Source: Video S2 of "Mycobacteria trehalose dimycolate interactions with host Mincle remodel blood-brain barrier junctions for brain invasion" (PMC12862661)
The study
The authors inject fluorescent mycobacteria into the bloodstream of transparent zebrafish larvae and use confocal microscopy to study how the bacteria interact with the blood vessels of the brain.

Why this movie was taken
To follow one infected brain vessel continuously over hours, which fixed samples and single time points cannot do. The larva is 4 days post-fertilization or post-infection (the legend says "4 dpi", days post-infection) and carries Mycobacterium marinum. The images are 3D surface renderings of confocal data, in a single panel. Green is the vessel: a red fluorescent endothelial marker, pseudo-coloured green (the exact transgenic line is not stated for this movie). Blue is the fluorescent bacteria. Images were captured every 5 min for about 7 h; the printed clock runs from 00:00 to 6:54:15 (h:min:s). Scale bar 10 µm. A white arrow in the first frame was added by the authors. The viewing angle or zoom may change during the movie.

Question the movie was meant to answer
What, if anything, happens over time to the vessel surface and to the bacteria, where, and how long does any change last?

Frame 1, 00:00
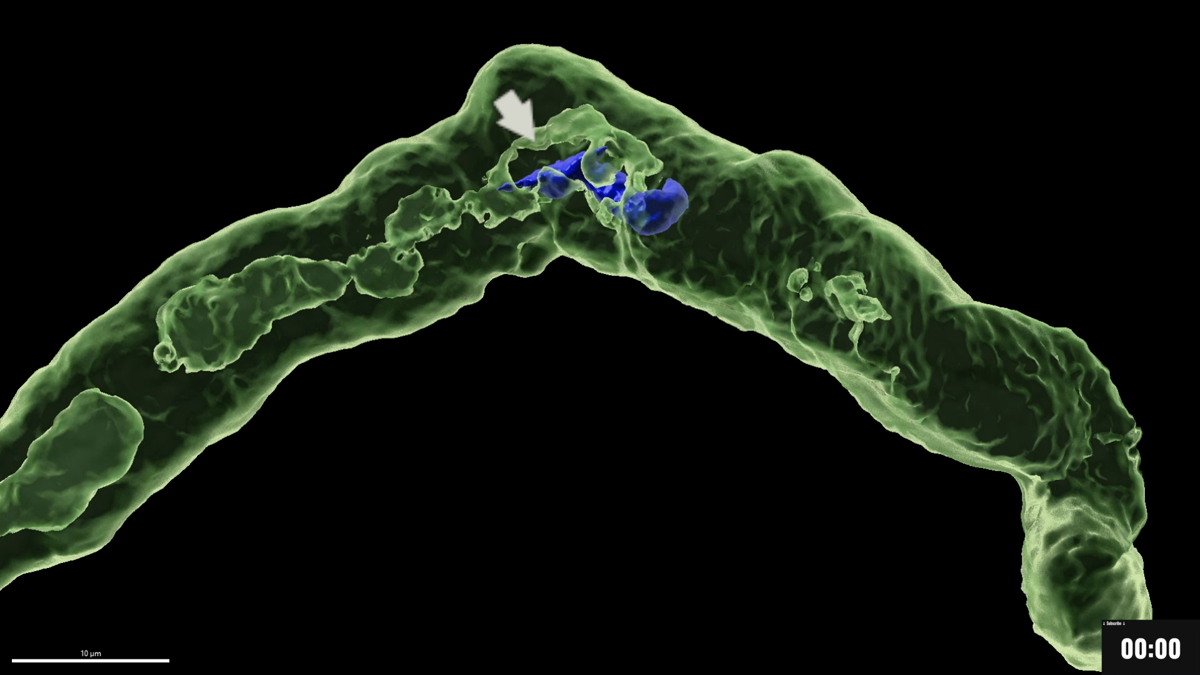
Brain capillaries are tubes of thin endothelial cells sealed by tight junctions. Together with pericytes, they form the blood-brain barrier, which normally keeps blood-borne microbes out of the tissue. Here *Mycobacterium marinum*, injected into the blood, has lodged in a vessel about 10 µm wide. In other infected larvae, microcolonies attach mainly at branch points and can block flow (PMC12431238). The experiment asks whether the endothelium around the bacteria stays intact, remodels or opens, and whether the bacteria grow, move or leave. Seven hours allows roughly one doubling at the slow rate known for this species, so any fast change would more likely reflect host remodelling or bacterial movement.

At the start, the bacteria form a compact cluster about 12 µm long at the vessel's bend, much longer than one bacillus and so probably a small microcolony. Endothelial marker forms an irregular rim around a dark gap about 5 by 2 µm beside it, with strands partly wrapping the bacteria. The arrow marks this site.

The rim could border a real gap in the wall. The ragged-edged patches along the straight arm are different: they look about twice as bright as bare wall, as an extra inner surface, probably the lumen, would, so they are not damage. Macrophages are unlabelled, so the bacteria could be inside one, and one frame cannot show whether they are luminal, intracellular or already outside.

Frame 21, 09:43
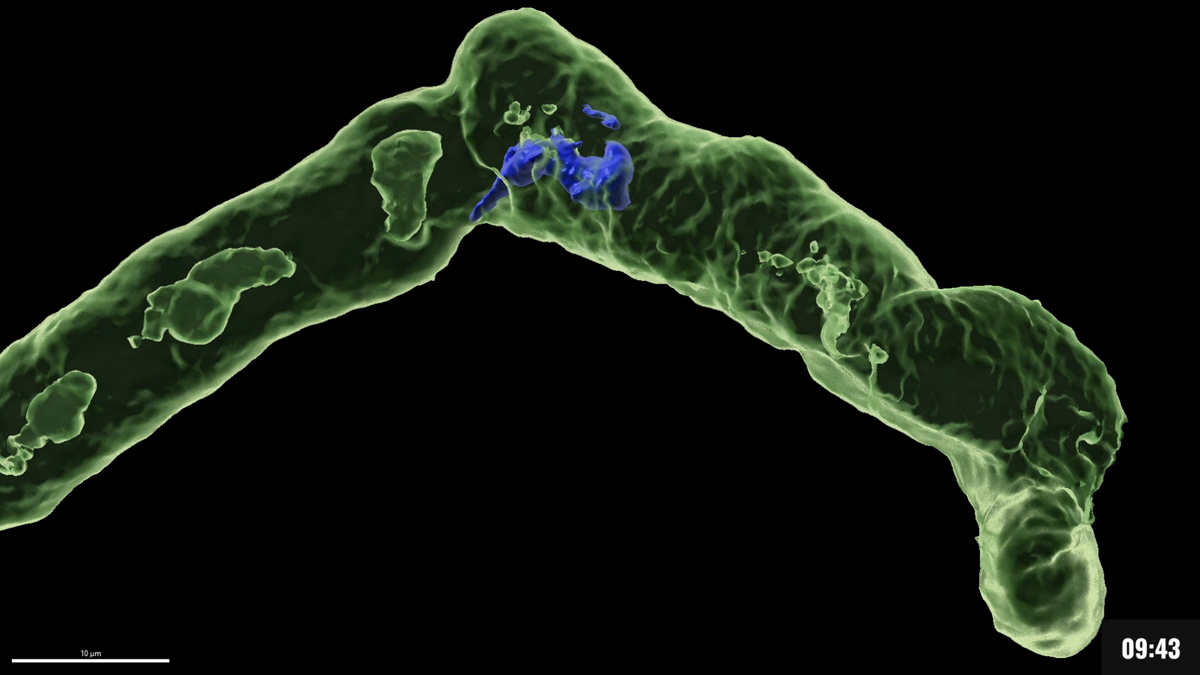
Within about ten minutes (three time points at 5 min spacing), the endothelial surface around the bacteria reorganises. By about 5 min the broad rim at the arrowed site has shrunk to a small ring, with a hole of about 1 µm, beside the cluster, and now only small fragments remain. If the rim bordered an opening, it has narrowed or closed. Rapid actin-driven membrane remodelling could act this fast, but patches away from the bacteria also split and reshape, so a wider change in the vessel may contribute.

The bacteria stay at the bend but change arrangement. One end forms a thin tail reaching the inner wall; at about 5 min its tip lies right at the vessel's edge, and by now it has pulled slightly back. A piece about 2 µm long, the size of a single bacillus, lies apart from the main mass. Growth is too slow to explain this; flow, a moving unlabelled phagocyte or endothelial movement could. The tail comes closest to leaving the vessel outline, but nothing shows that bacteria have crossed the wall.

The bend also sharpens and a crease appears across it, while the far end of the vessel shifts, so tissue movement may contribute.

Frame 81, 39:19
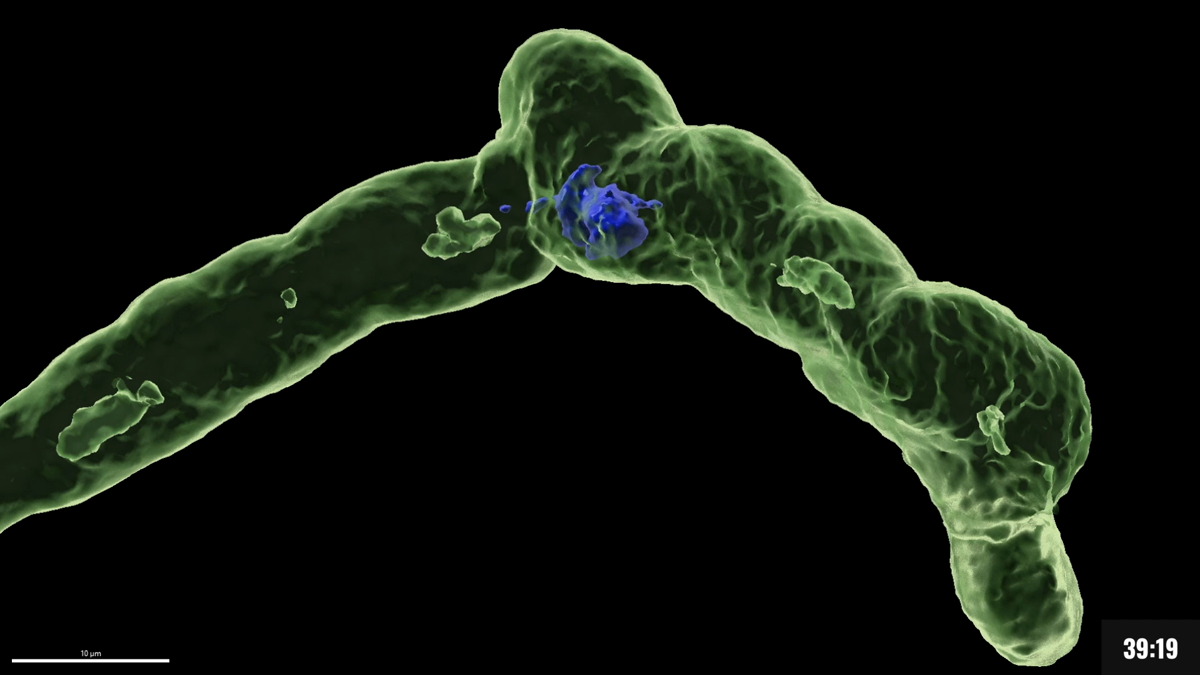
The bacteria gather into a tighter mass while the endothelium around them stays largely continuous. The loose piece rejoins the main group within about 15 minutes. The tail persists until about 29 min, then thins and breaks up, leaving two specks beside the crease. The main mass shortens from roughly 10 to 6-7 µm and becomes rounder. This is rearrangement rather than growth; an unlabelled phagocyte gathering the bacteria, or the endothelium pressing on them, could cause it, though tilting of the vessel would also make the cluster look shorter. The fading tail is no proof of bacterial death or escape.

The large rim at the arrowed site does not return; only tiny marks flicker there. Away from the bacteria, one patch shrinks almost to nothing, while another near the crease shrinks, enlarges and shrinks again. The straight arm also thins slightly, from about 10 to 9 µm. Patches that wane as the tube thins fit pieces of the inner, luminal surface better than infection-driven holes.

The bulge at the bend becomes more pronounced and the constrictions beside it deepen, probably through local wall deformation or whole-vessel movement.

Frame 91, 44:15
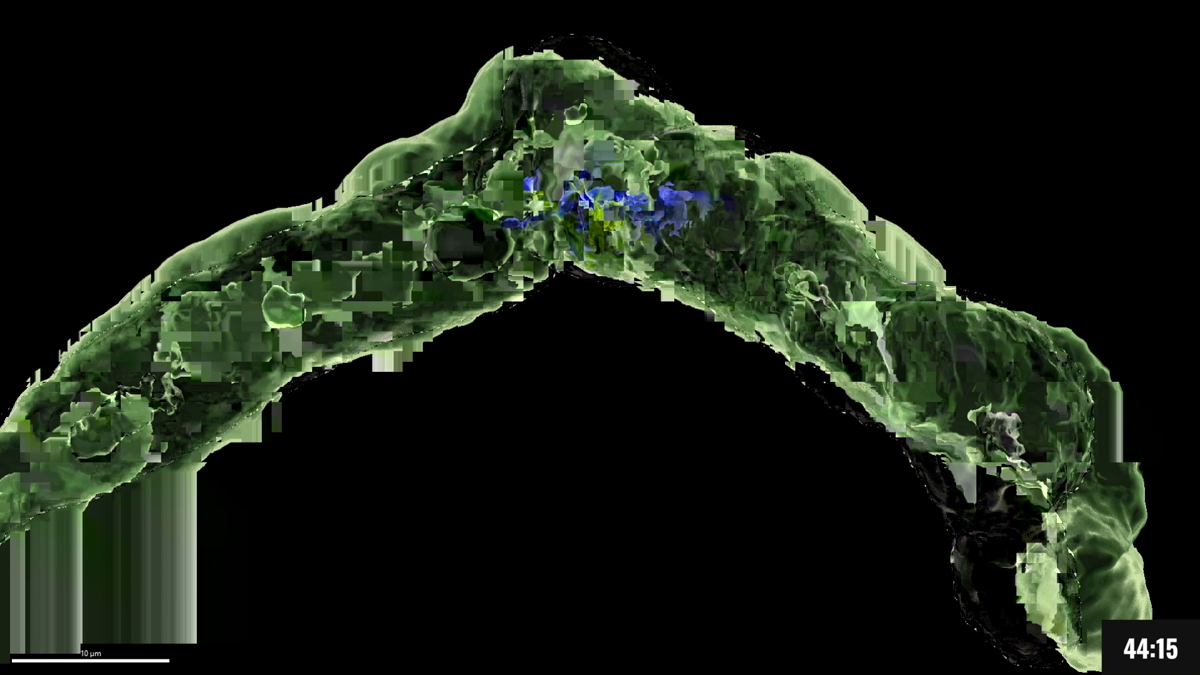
No change in the endothelium or bacteria can be established over these five minutes. The vessel and bacterial cluster stay the same until about 41 min, probably because the same 5-min time point is still being displayed. At 44 min the image is broken by video-decoding errors, so the apparently shredded wall, missing stretch near the far end and scattered bacteria should not be read as vessel rupture or bacterial dispersal.

What survives is limited: bacterial signal is still near the bend, and the cleaner parts of the endothelial outline lie outward of their former position on both arms, with the far end displaced sideways. If real, a shift along so much of the vessel would fit movement of the surrounding tissue or larva, or a changed view, better than a local endothelial response to the bacteria. Whether the cluster has stayed compact, and whether any gap has opened beside it, needs the next clean time point.

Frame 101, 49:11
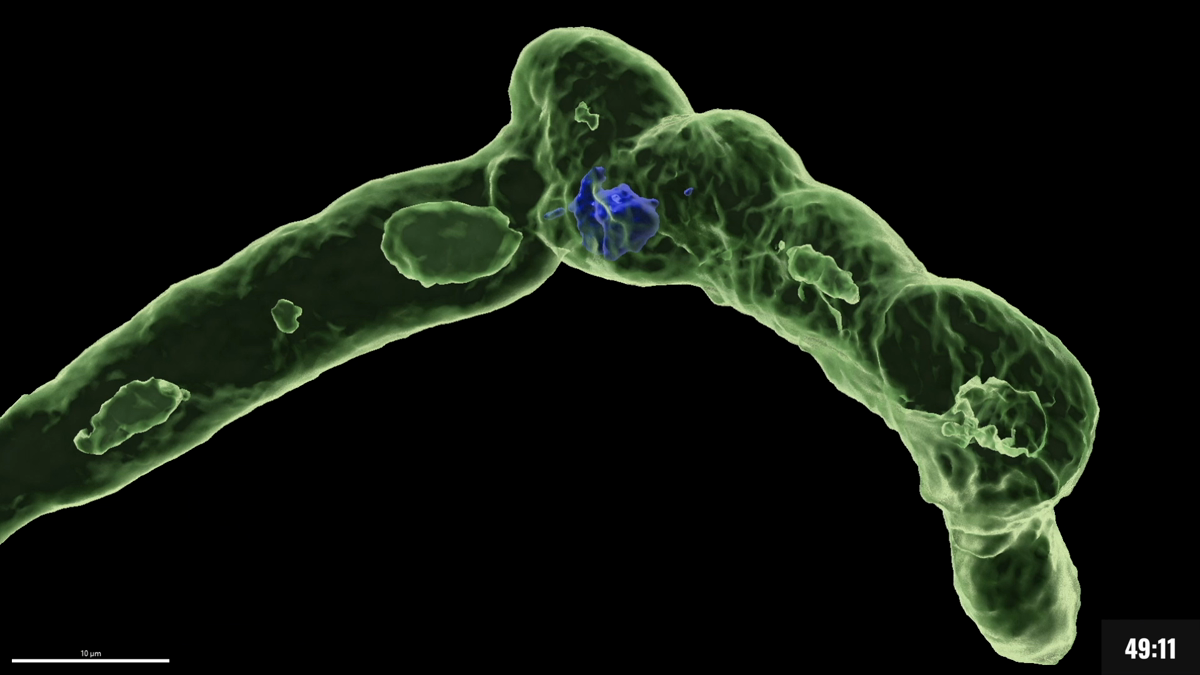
The vessel wall is continuous and the bacteria remain together at the bend, so the broken image five minutes ago hid no rupture or dispersal. The outward shift I tentatively described then is not sustained; it was either brief tissue movement or more decoding damage.

The bacterial mass is compact, about 6 µm across, with only a short side projection and a tiny separate fleck. Endothelial marker strands cross it, consistent with membrane draped over or around it, but whether it lies in the lumen or within the endothelium remains unresolved.

The wall shows no large opening at the cluster, only a ring under 2 µm wide in the bulge beside it. The largest patch, about 9 by 5 µm, has reappeared in the straight arm next to the crease, and a ragged one lies near the far end, both away from visible bacteria. The large patch is smooth-edged and about twice as bright as the bare wall around it. An extra inner surface enclosing an open stretch of lumen would look like this; a missing or thinned wall would look darker, so bacterial exit is not the explanation. Bulges and constrictions persist along the infected arm, probably from wall deformation.

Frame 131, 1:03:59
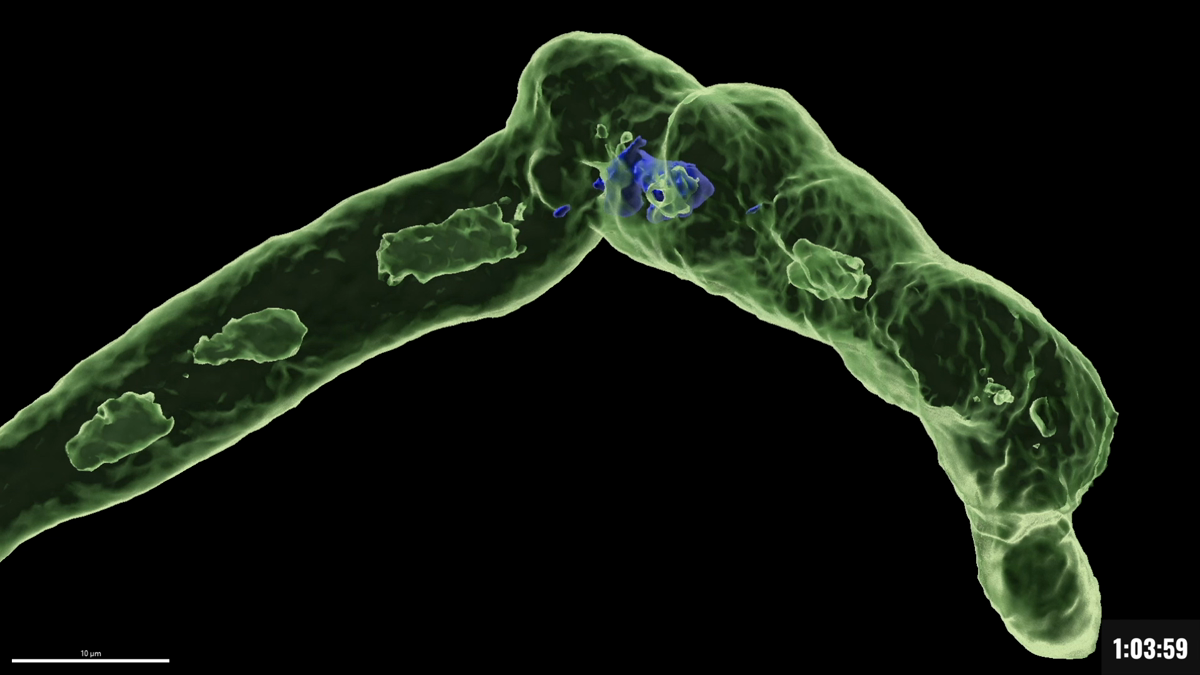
The endothelium over the bacteria changes in the last time point: by 1:04 a knot of marker-rimmed loops about 3-4 µm across lies directly over the cluster, with bacterial signal showing through one small ring. This could be membrane ruffling around the bacteria or the start of a small opening. Over the same step a patch in the bacteria-free arm grows from specks to about 7 µm and the vessel just beyond the bend widens from about 10.5 to 12 µm. Part of the change may therefore be a general swelling of the lumen, and one time point cannot show persistence.

The bacteria loosen slightly, spreading from about 6 to 7-8 µm into two connected lobes. By 59 min a thread about 3 µm long reaches along the vessel, probably linking the previously separate fleck to the mass; five minutes later only a fleck remains there. Flow, a moving phagocyte or wall movement could pull bacteria this way faster than growth. The outer wall stays continuous, and no bacteria appear outside it. The fold beside the cluster sharpens, suggesting continued local deformation.

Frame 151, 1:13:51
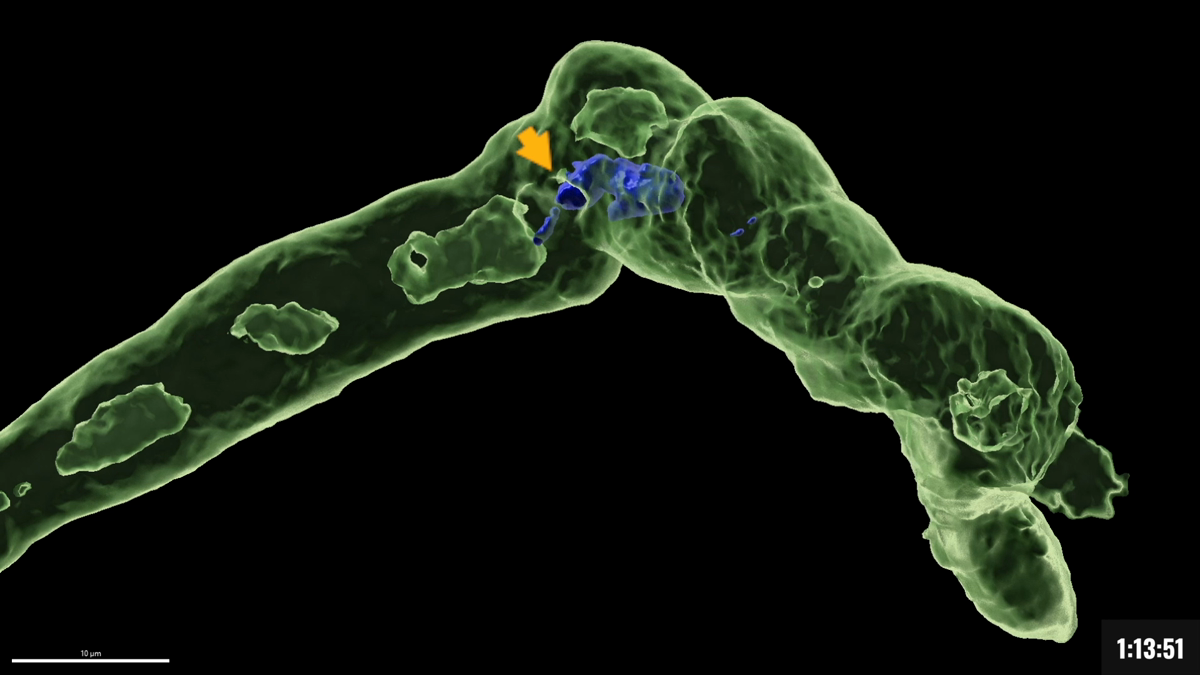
The bacteria shift about 3.5 µm in one step, toward the straight arm and the bulge of the bend, and the endothelium may be opening locally around their leading end. A new arrow from the authors marks this spot. By 1:09 a thin marker rim about 2 µm wide borders that end; at 1:14 the rimmed end remains, with a rod-like piece 2-3 µm long trailing from it toward the straight arm. Bacterial signal inside the rim looks unveiled by endothelium, which fits a small pore or a membrane cup around bacteria. With bacteria still within the vessel outline, exit is not shown.

The knot over the cluster was brief: by 1:09 a patch lies beside the bacteria, and it is gone by 1:14. Patches without bacteria also change, including a new one about 6 µm wide in the bulge. One in the straight arm carries a clean hole of about 1 µm, roughly 7 µm from the bacteria, so a hole alone does not mark infection.

Near the far end, an endothelial flap grows from a nub to about 5 µm, away from bacteria. It may be a sprout, or a neighbouring branch crossing the rendering threshold.

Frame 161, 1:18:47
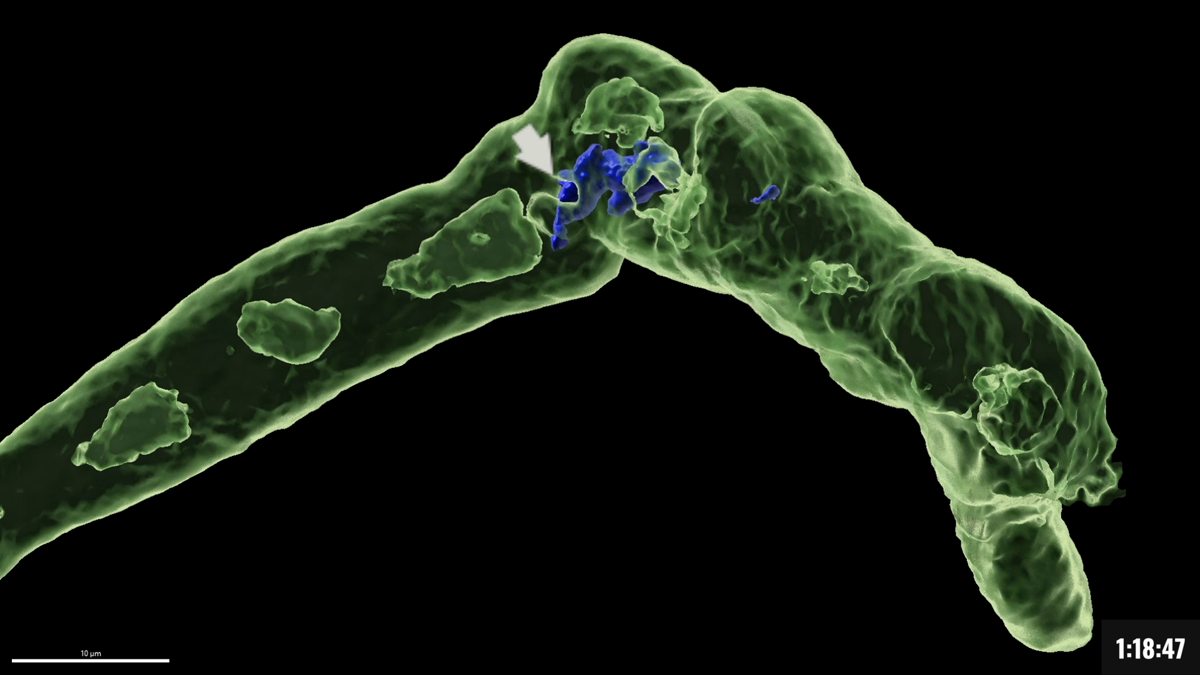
The endothelium at the arrowed end of the cluster keeps a small marker rim, 1-2 µm wide, around exposed bacterial signal. Since it appeared by 1:09, it has lasted about 10 minutes, longer than the knot at 1:04. That persistence favours a real local structure, either a small pore or a membrane cup, but the bacteria are still within the vessel outline.

At the cluster's other end, a new ragged loop about 3-4 µm wide forms within one time point, with bacteria showing through it and folded marker beside it toward the crease. Membrane may be reorganising at both ends, although a bacteria-free patch farther along also grows from a speck to nearly 4 µm.

The trailing rod now joins the main mass as a short leg, and two flecks beyond the crease are replaced by one 2 µm piece, consistent with bacterial regrouping. The flap near the far end shrinks to a nub while that arm shifts, making the sprout I suggested less likely.

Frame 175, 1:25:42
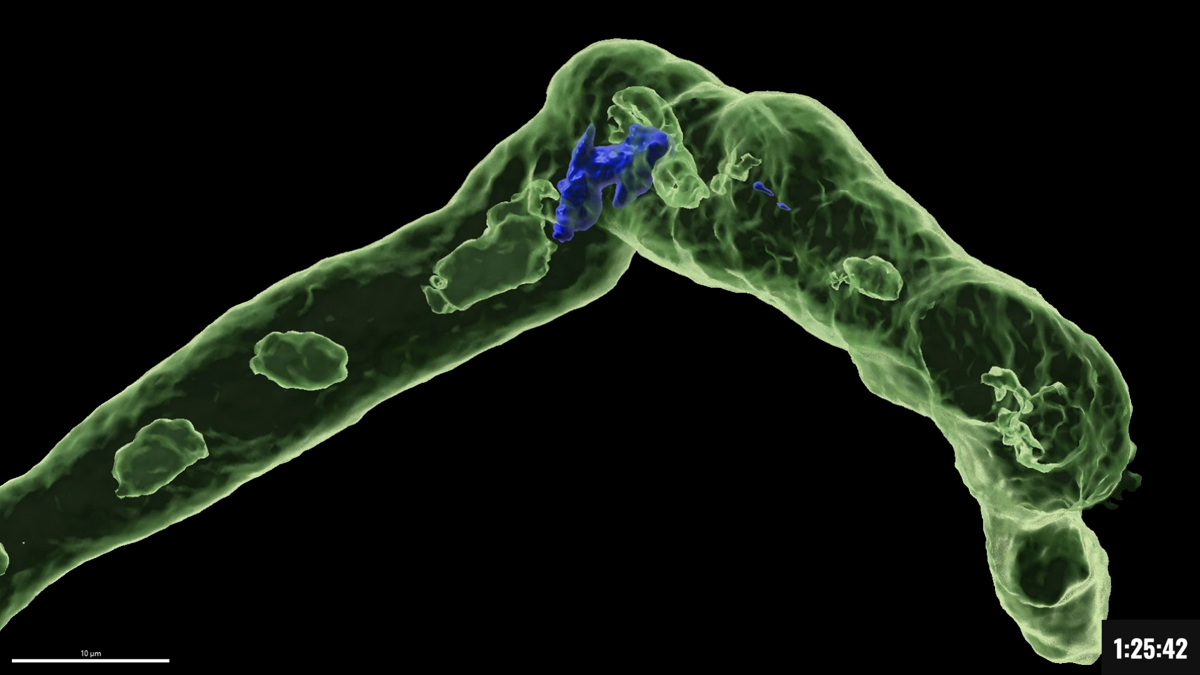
The endothelium no longer forms the small rim around the bacteria at the arrowed end, so that structure was transient. It lasted from about 1:09 to at least 1:20 and is gone in the next time point, by 1:24. A brief pore that resealed or a membrane cup that retracted would both fit.

As the rim goes, the cluster appears less veiled by endothelium along much of its roughly 10 µm length, with a new spike toward the bulge. Bacteria may have moved through or onto the wall facing us, but a locally dim wall would look the same, and this view cannot show depth. The ragged loop at the other end is replaced by a smoother ring about 3 µm wide beside the bacteria, so endothelial reshaping continues there. Beyond the crease, the single piece becomes two flecks.

The whole vessel also shifts by 1-2 µm, and bacteria-free patches change shape, so tissue movement and thresholding still contribute.

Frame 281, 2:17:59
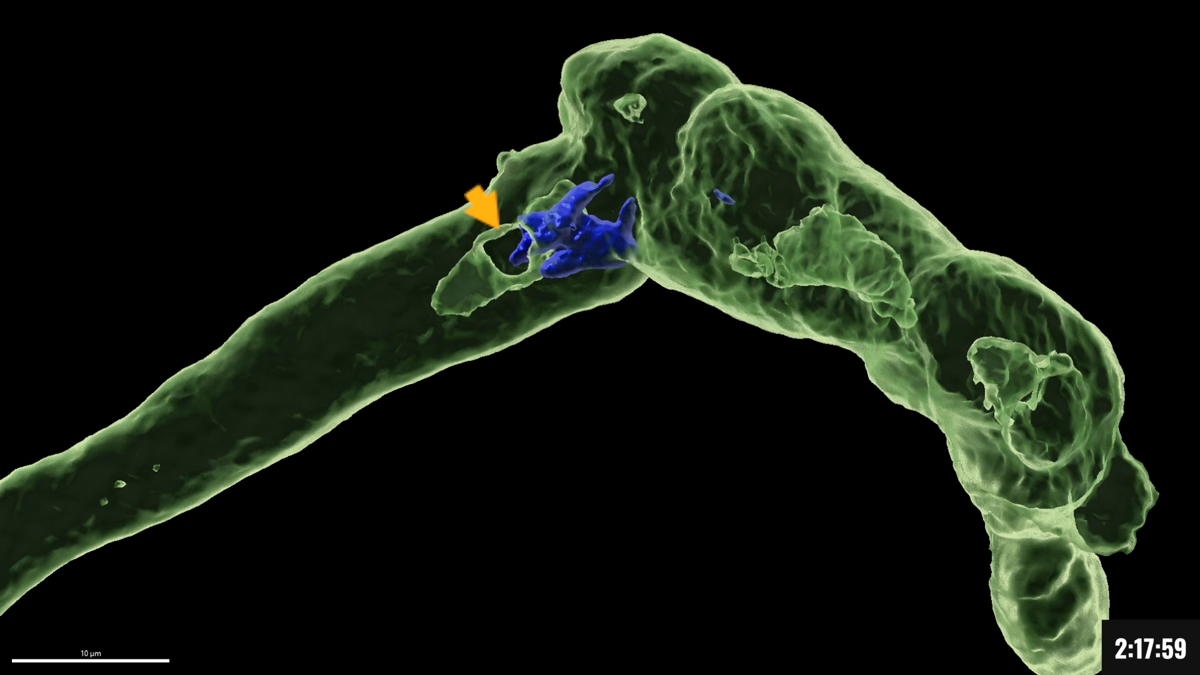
The bacteria begin to slide from the bend into the straight arm while the endothelium at their leading end opens, closes and re-forms. Between about 2:00 and 2:18 the cluster moves as a unit by 3-5 µm along the vessel, keeping its length of about 9 µm. *M. marinum* is non-motile, so flow, an unlabelled phagocyte or the endothelium probably carries it.

By 1:34 a bacterial prong about 3 µm long extends from that end through a thin marker rim, and it is still threaded at 2:00. By 2:03 rim and prong are gone; at 2:13 a ring about 2.5 µm wide appears, and at 2:18 a dark gap of about 3 µm has bacteria at its edge. The rim's loss at 1:24 was therefore an interruption. A small opening or a membrane cup would both fit. The bacteria still lie within the vessel outline, so exit is unproven.

The straight arm thins from about 9.7 to 8.2 µm as its bacteria-free patches dwindle to specks. Both together fit a deflating lumen; a dimming marker should make cavities look larger.

At the crease end, a ragged loop about 6 µm wide breaks up by 2:03. The far-end flap returns, about 5 µm long, perhaps a protrusion or neighbouring branch.

